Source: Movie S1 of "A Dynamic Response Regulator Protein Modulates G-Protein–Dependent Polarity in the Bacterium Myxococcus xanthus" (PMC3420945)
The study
M. xanthus is a rod-shaped bacterium that moves over surfaces with two systems, A-motility and S-motility (type-IV pili), and periodically reverses by exchanging the roles of its two cell poles. The authors use mutants, fluorescent fusions and motility assays to study how the proteins RomR (which contains a response regulator domain), MglA (a Ras-like G-protein) and MglB (its GTPase-activating protein) relate to one another in controlling motility.

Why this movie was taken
It belongs to the single-cell motility assay comparing deletion mutants. The cells lack romR and lie on hard (1.5%) agar, where S-motility is inefficient. Single panel with no fluorescent marker; cells appear as dark rods on a pale background, probably phase contrast (not stated for this movie). One image every 30 s for a total of 20 min (40 frames). No clock or scale bar is visible in the frames supplied, and no scale is given.

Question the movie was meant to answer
How, if at all, do individual cells lacking romR change position over time on hard agar?

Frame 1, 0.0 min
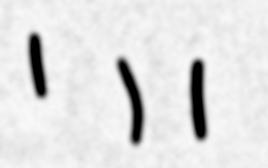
Three separate *Myxococcus xanthus* cells lacking romR lie on hard agar, each well clear of the others, so any displacement should reflect a cell's own engine rather than pushing by neighbours. In other work, lone wild-type cells on such agar glide mainly by A-motility: Agl/Glt machines assemble near the leading pole, grip the surface at focal adhesions and drive the rod along its long axis at a few micrometres per minute. Type-IV pili, which pull by retracting at the leading pole, contribute little here. GTP-bound MglA marks that leading pole and stimulates motility, while MglB at the opposite pole turns MglA off; the Frz pathway triggers the pole swap behind reversals.

The experiment asks what is left of this without RomR. A cell with working polarity should travel several body lengths in 20 min, one with confused poles might shuttle back and forth, and one with no active engine should stay put.

At this moment the cells are intact rods without visible constrictions. The shorter one is probably younger, and the bent middle cell shows the flexible envelope typical of the species. Nothing in their shape reveals which pole leads, and a single frame cannot show whether they move.

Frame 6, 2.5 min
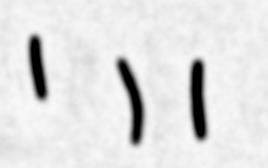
The romR-lacking cells are producing almost no net gliding. The middle and right-hand rods keep both poles and their exact curvature in place for 2.5 min, so they show neither sustained travel nor the back-and-forth shuttling expected if working engines were merely switching poles too often, at least at 30 s sampling.

The short cell may be a slight exception: both its poles creep the same way along its long axis, by only a few percent of its length. Its neighbours stay fixed, which argues against stage drift, and its length is kept, which argues against growth. This could be weak residual propulsion or passive slipping on the agar; the shift is too small to tell. An actively gliding wild-type cell would typically cover a body length or so in this time.

Probably, without RomR, too little active MglA reaches a pole to assemble or stimulate the Agl/Glt machinery. However, 2.5 min could also fall within a pause, and these frames show no proteins.

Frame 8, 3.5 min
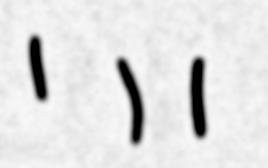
The right-hand romR-lacking cell now makes one small axial step. It holds still until 3.0 min, then both its poles shift the same way by roughly 3% of its length within 30 s, keeping its length, so this is displacement and not growth. The leading end bears slightly to one side and the trailing end follows the rod's own curve, as expected for a cell sliding along its long axis. The middle cell stays fixed, which argues against stage drift. The short cell's earlier creep goes on by only about 1% of its length up to 3.0 min and then stops.

The right-hand cell is therefore not completely immobile, but one step does not amount to sustained gliding. A few Agl/Glt complexes may have engaged briefly, a pilus may have tugged, or the rod may have slipped passively along its easiest axis; the frames cannot separate these. If the step is active, losing RomR would leave the motors intact but rarely switched on, consistent with scarce polar MglA activity, though that remains a guess.

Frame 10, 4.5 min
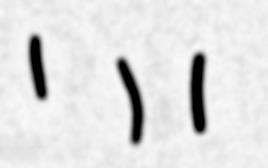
The right-hand romR-lacking cell gives back about half of its first step and then makes a larger axial jump, so its displacement comes in brief bursts with partial returns. By 4.0 min it has slipped back by about 1% of its length. Within the next 30 s both poles slide forward by about 7%, with length kept. The flexible rod changes shape as it goes, its front tilting and its rear straightening, because every part follows the same curved line on the agar. The middle cell remains anchored, so stage drift does not explain this. The short cell shifts about 2% the same way, which for it is a partial return from its earlier creep.

A repeated step makes a single accidental slip less likely, and could reflect short-lived force production: a few Agl/Glt complexes gripping and then letting go, or a pilus retracting. Stored strain in an adherent rod being released remains possible. Gliding that stayed engaged should carry the cell forward frame after frame, and it does not. If the jump is active, the force-generating machinery survives without RomR, and what is missing is sustained activation, plausibly by polar MglA.

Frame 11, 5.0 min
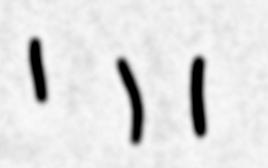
The right-hand romR-lacking cell now slides back, so its 4.5 min jump did not start a run. Both poles retreat together by about 4% of its length, undoing more than half of that jump within 30 s. The short cell makes its largest shift so far, by a similar 4–5% of its length and in the direction of its early creep, with length kept. It now lies about 7% from where it began. The middle cell stays anchored, again ruling out stage drift.

A jump reversed this soon weakens the idea that a few Agl/Glt complexes stayed engaged. Elastic recoil of an adherent rod, or a brief pull from the other pole, would fit better. If these cells have a typical length of 5–7 µm, the right-hand cell's speed is roughly 0.4–0.6 µm/min; in other work, control cells glided singly on 1.5% agarose at 2.1 ± 1.7 µm/min (PMC3000849).

However, the two cells move in parallel, the same way and by nearly equal distances. A thin liquid film creeping over the agar could carry both while the middle cell stays stuck, so active propulsion is not proven.

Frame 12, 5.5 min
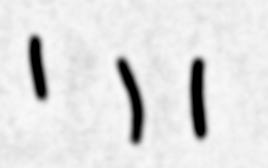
The short and right-hand romR-lacking cells now part company. The short cell backs up along its long axis by about 4% of its length, both poles together, recovering most of its last slip. The right-hand cell keeps retreating by about 2%, its second backward interval in a row, which leaves it only 1–2% from where it began. The middle cell stays anchored.

This weakens my 5.0 min suggestion that one creeping liquid film carried both cells, although local flows could still differ. The short cell's turn need not be a Frz-driven reversal, in which the poles exchange roles: elastic recoil of an adherent rod, or a brief pull from the other pole, could do the same. The right-hand cell's minute-long return to nearly its old place also resembles relaxation of a rod that was held and displaced.

Displacement thus remains small and poorly directed, with no fast run. Probably the motors or pili engage only weakly when polar MglA activity is low, but passive slipping is not excluded.

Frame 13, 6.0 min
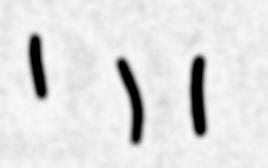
The right-hand romR-lacking cell changes direction again, moving forward by about 3% of its length after a minute of retreat, so its small slips go back and forth along one axis. Both its poles shift together, keeping that length. The front end bears slightly to one side and the rear follows the rod's curve, so the cell slides as a unit and does not grow or swing. The middle cell stays fixed, which again argues against stage drift. The short cell moves about 2% the same way, its second interval of return towards its starting place.

At a typical length of 5–7 µm, the right-hand cell's step equals roughly 0.3–0.4 µm/min, below the estimate at 5.0 min. Force, if active, therefore changes sign without building up. Few Agl/Glt complexes may engage, without agreeing on a leading pole, at a time when polar MglA activity is low, but a weak pilus pull or passive slipping fits equally well. The middle cell's persistent stillness suggests that inactivity or strong adhesion, not steady slow gliding, prevails in at least some of these cells.

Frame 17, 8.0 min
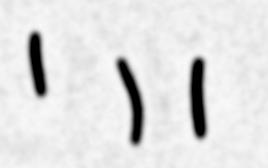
The romR-lacking cells still fail to turn small displacements into travel. The right-hand cell slips along its long axis by about 3% of its length between 6.5 and 7.0 min, returns by as much within 30 s, and after a further 2% the same way ends slightly behind where it stood at 6.5 min. The middle cell stays fixed, so the stage did not cause this. The short cell pauses at 6.5 min and then creeps steadily one way, covering about 4% of its length in the next 1.5 min and passing its original position.

The right-hand cell's quickly undone step looks more like a loosely attached rod jiggling or recoiling than a Frz-driven pole swap followed by gliding in the new direction. It also weakens my earlier reading of similar steps as bursts of Agl/Glt force. The short cell's creep is better sustained but very slow; a weak drive or slow relaxation could produce it, and because its neighbour retreats the other way in the last minute, one shared film flow does not explain both. Two minutes would usually give a gliding wild-type cell most of a body length or more. Probably propulsion is not being properly switched on at either pole, consistent with too little active MglA, though the movie cannot show that.

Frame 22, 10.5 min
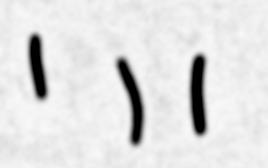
The romR-lacking cells remain essentially parked, with two brief slips at different times. The short cell slides along its axis by about 3% of its length between 8.5 and 9.0 min, then stays put. The right-hand cell holds its position until 10.0 min, then both poles shift together, opposite to the short cell's step, by about 5% of its length within 30 s, with its length kept. The middle cell stays anchored throughout.

Because the steps differ in timing and direction, neither stage drift nor one shared film flow explains both; each cell is probably acted on locally. The right-hand cell's roughly 2 min of stillness before an abrupt step fits a rod stuck to the agar that suddenly lets go, but also a brief Agl/Glt engagement or pilus pull. My 8.0 min recoil reading therefore need not cover every step. Halfway through the movie, no cell has started a sustained run, so a chance pause now looks a poor explanation; probably the motors are seldom activated, perhaps for want of polar MglA.

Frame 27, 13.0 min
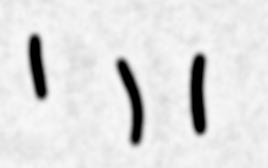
The romR-lacking cells produce no sustained movement over these 2.5 min, but two of them still rock. The right-hand cell slips back along its long axis by 1–2% of its length at 11.5 min and forward by about 3% by 12.5 min, ending within about 1% of where it began. The short cell shifts about 2% one way at 11.5 min and nearly 3% back by 12.0 min. At 11.5 min the two move in opposite directions, so no shared flow carried them, and the middle cell stays anchored.

The right-hand cell keeps the position it gained in its 10.0–10.5 min step, so that step was not simply undone by elastic recoil, yet it did not start a run either. Whatever supplied the force, whether Agl/Glt complexes, a pilus or release from the agar, did not stay engaged. This further supports the view that sustained activation is missing, plausibly because too little active MglA accumulates at a pole. Near-stillness alone cannot tell whether the motors are unassembled, assembled but idle, or held by strong adhesion.

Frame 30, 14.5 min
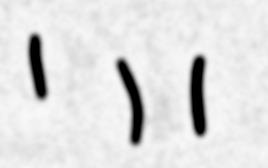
The romR-lacking cells remain parked, with no run starting at any pole. The right-hand cell creeps along its long axis by only about 2% of its length up to 14.0 min, both poles shifting together, and then stops. That is no larger than its earlier rocking, so it is weak evidence for propulsion: slight slipping on the agar would look the same. The short cell shifts by only about 1% and is back by 14.0 min. The middle cell stays where it was, so the stage did not produce the creep.

No rod buckles or bends noticeably in a way that might betray an engine pushing against a stuck pole. This leans slightly towards idle or unassembled Agl/Glt machines over active ones held back by adhesion, though a weak force might not bend the rod visibly. Scarce active MglA at the poles remains the probable cause, but it is inferred, not seen.

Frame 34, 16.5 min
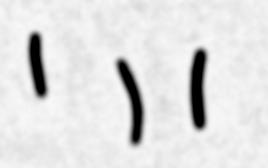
The right-hand romR-lacking cell slides again, in its largest displacement so far. It is still until 15.0 min and slips back by only 1–2% of its length at 15.5 min. It then advances by about 4% and 6% in two successive intervals, which carries it about 13% from where it began. Both poles move together, the front bearing slightly to one side and the rear following the rod's curve, so the cell slides along its own contour without growing. The middle cell stays anchored, which rules out stage drift.

At a typical length of 5–7 µm, this is roughly 0.5–0.7 µm/min, still well below usual wild-type gliding. Motion persisting for a minute fits a brief release from the agar less well, so my 14.5 min leaning towards idle Agl/Glt machines may not hold for this cell. Probably a few engage transiently despite scarce polar MglA activity, or a pilus pulls. However, the short cell creeps the same way by about 2% in the last interval, so passive drift in a liquid film remains possible.

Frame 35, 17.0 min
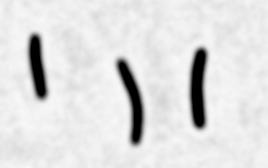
The right-hand romR-lacking cell's latest slide dies away, while the short cell backs up. The right-hand cell shifts onward by only 1–2% of its length, within its usual jitter, so whatever drove it for about a minute has largely stopped instead of building into a run. Both poles of the short cell move the opposite way along its axis by about 3%, with length and shape kept, roughly undoing its small creep of the previous interval. The middle cell stays anchored.

This weakens my 16.5 min suggestion that one drifting liquid film carried both cells, although local flows could differ. A step cancelled this quickly looks more like a loosely attached rod rocking or recoiling than a Frz-triggered pole swap, which should be followed by gliding in the new direction. Any Agl/Glt or pilus force is evidently not sustained, probably because little active MglA is available at a pole.

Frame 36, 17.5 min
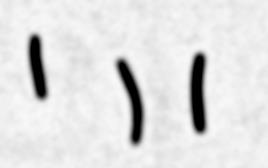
The right-hand romR-lacking cell turns back after its near-halt at 17.0 min. Both poles retreat together along the long axis by about 6% of the cell's length in 30 s, with its length kept, so it gives up nearly half of the distance it had gained. The middle cell is fixed and the short cell is nearly so, which argues against stage drift and against one liquid film carrying all three.

The cell's more tilted end moves sideways along the curve it followed on the way out, while its mid-body stays on the same line. It therefore backs along its existing track on the agar, as gliding or passive axial slipping would both allow. At a typical length of 5–7 µm, the rate is roughly 0.6–0.9 µm/min, still well below usual wild-type gliding.

A retreat as fast as the advance could be elastic recoil of an adherent rod, or a brief engagement of Agl/Glt complexes or a pilus working from the other pole. A Frz-driven pole swap should be followed by gliding in the new direction, and one interval cannot show that.

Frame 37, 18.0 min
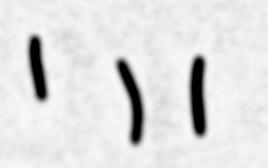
The right-hand romR-lacking cell keeps retreating, but more slowly. Both its poles shift together by about 4% of its length in the direction of the previous step, so within a minute it has undone the 10% it gained by 16.5 min and lies only about 4% from where it began. Its length holds, and it straightens back towards its earlier shape because the flexible rod follows the same curved line. At a typical length of 5–7 µm this is about 0.4–0.5 µm/min, slower than its previous step. The middle cell stays anchored, which argues against stage drift.

A second interval of retreat could be the new direction after a pole swap, but the slowing is more like relaxation of a displaced rod. Brief Agl/Glt engagement at the other pole, a pilus pull or repeated passive slipping remain possible. The short cell creeps the same way by about 2%, so a shared film flow is not fully excluded. Any drive thus remains weak and poorly directed, probably because little active MglA reaches a pole.

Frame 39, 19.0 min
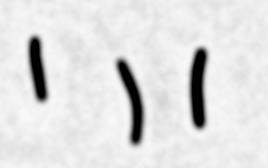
The right-hand romR-lacking cell turns forward again and slides for a full minute: both poles shift along its axis by about 3% of its length by 18.5 min, then by another 7% by 19.0 min. This brings it back to the place it had reached at 17.0 min, about 14–15% from where it began. Its length holds, the leading end bears to one side and the trailing end follows the rod's curve, so the whole cell travels along its own contour. The middle cell stays anchored, and the short cell shifts by only about 1% the other way, which weakens the shared-film idea I kept open at 18.0 min.

This burst matches the one ending at 16.5 min, with a full retreat between them. The cell therefore goes back and forth over one short stretch instead of advancing. Repeated minute-long bursts fit brief Agl/Glt engagement without a fixed leading pole, or pilus pulls, better than a single adhesive release, though repeated slipping on an elastic attachment is not excluded. At a typical length of 5–7 µm, even the faster step is only about 0.7–0.9 µm/min. The machinery may thus survive without RomR but lack direction, plausibly for want of active polar MglA.

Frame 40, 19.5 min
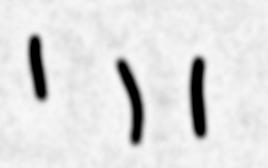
The right-hand romR-lacking cell undoes its last burst in the largest single step in these notes: both poles slide backward by about 12% of its length in 30 s, leaving it within about 3% of where it began. Its length holds and the rod straightens towards its earlier shape as it backs along its own curved track, so it slips along its contour without growing or swinging. The middle cell stays anchored and the short cell shifts about 2% the opposite way, so neither stage drift nor one shared flow explains the step.

At a typical length of 5–7 µm this is about 1.2–1.7 µm/min, so a romR-lacking cell can briefly move nearly as fast as gliding cells do (2.1 ± 1.7 µm/min for control cells in other work, PMC3000849). Speed is not what it lacks most. The step could be elastic recoil, sudden release from the agar, a pilus pull or brief Agl/Glt engagement at the other pole. As the movie ends, no cell has made a sustained run, so without RomR sustained and directed activation, plausibly by polar MglA, is probably what is lacking.

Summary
In wild-type *M. xanthus*, MglA-GTP at the leading pole stimulates motility, and MglB keeps MglA off at the other pole. Without romR, three isolated cells produced no sustained run in 19.5 min. The middle cell stayed anchored. The short cell slipped about 7% of its length along its axis by 5.0 min, crept back past its start by 8.5 min, and ended about 4% from it. The right-hand cell went back and forth: it jumped out to about 8% at 4.5 min and 14–15% at 17.0 and again at 19.0 min, each time largely returning within one to two frames, and ended about 3% from its starting place.

Single steps reached about 12% of a cell length in 30 s, so what is missing is direction and persistence more than momentary speed. In other work, MglA is diffuse without RomR (PMC3441718), and *romR* mutants do not glide because too little MglA-GTP accumulates to stimulate Agl/Glt assembly (PMC9481161). No protein was imaged here.

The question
Cells lacking romR hardly change position on hard agar: they stay put or make small axial back-and-forth slips that largely cancel. Gliding wild-type cells would typically travel several body lengths in this time. In the study's *mglB* movie, the cell shuttles over more than its own length.

The movie answers clearly for the three cells shown, since none makes directed progress. It answers only partly for the strain, because there are few cells and no wild-type control here. It cannot show whether RomR acts through MglA, or whether the residual slips are active.

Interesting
1. The right-hand cell's bend belongs to its path. Its outline stays on one curved line as it slides, so the rod bends and straightens as it passes. A slime trail or agar groove may guide it. Confidence is high for the path, low for its cause. Image slime with fluorescent lectin.

2. The slips reverse, often within a minute. *mglA* mutants were reported to make no net movement, though a few at swarm edges reverse often (PMC3000849), so unpolarized motors might compete here too. In the study's *romR mglB mglA* movie no tracked cell shifts more than about 1–2% of its length, whereas *romR mglB* cells slip much like these, a hint that slipping needs MglA. Confidence is low: few cells, separate slides. Test faster imaging of romR mutants also lacking mglA, aglQ (A-motility motor) or pilA (pili), alongside killed cells.

3. One cell never moves while its neighbours slip. It may adhere more strongly or lack any engaged motor. The difference is clear, but from one cell. Measure detachment under flow and track AglZ-YFP clusters in many romR mutant cells.

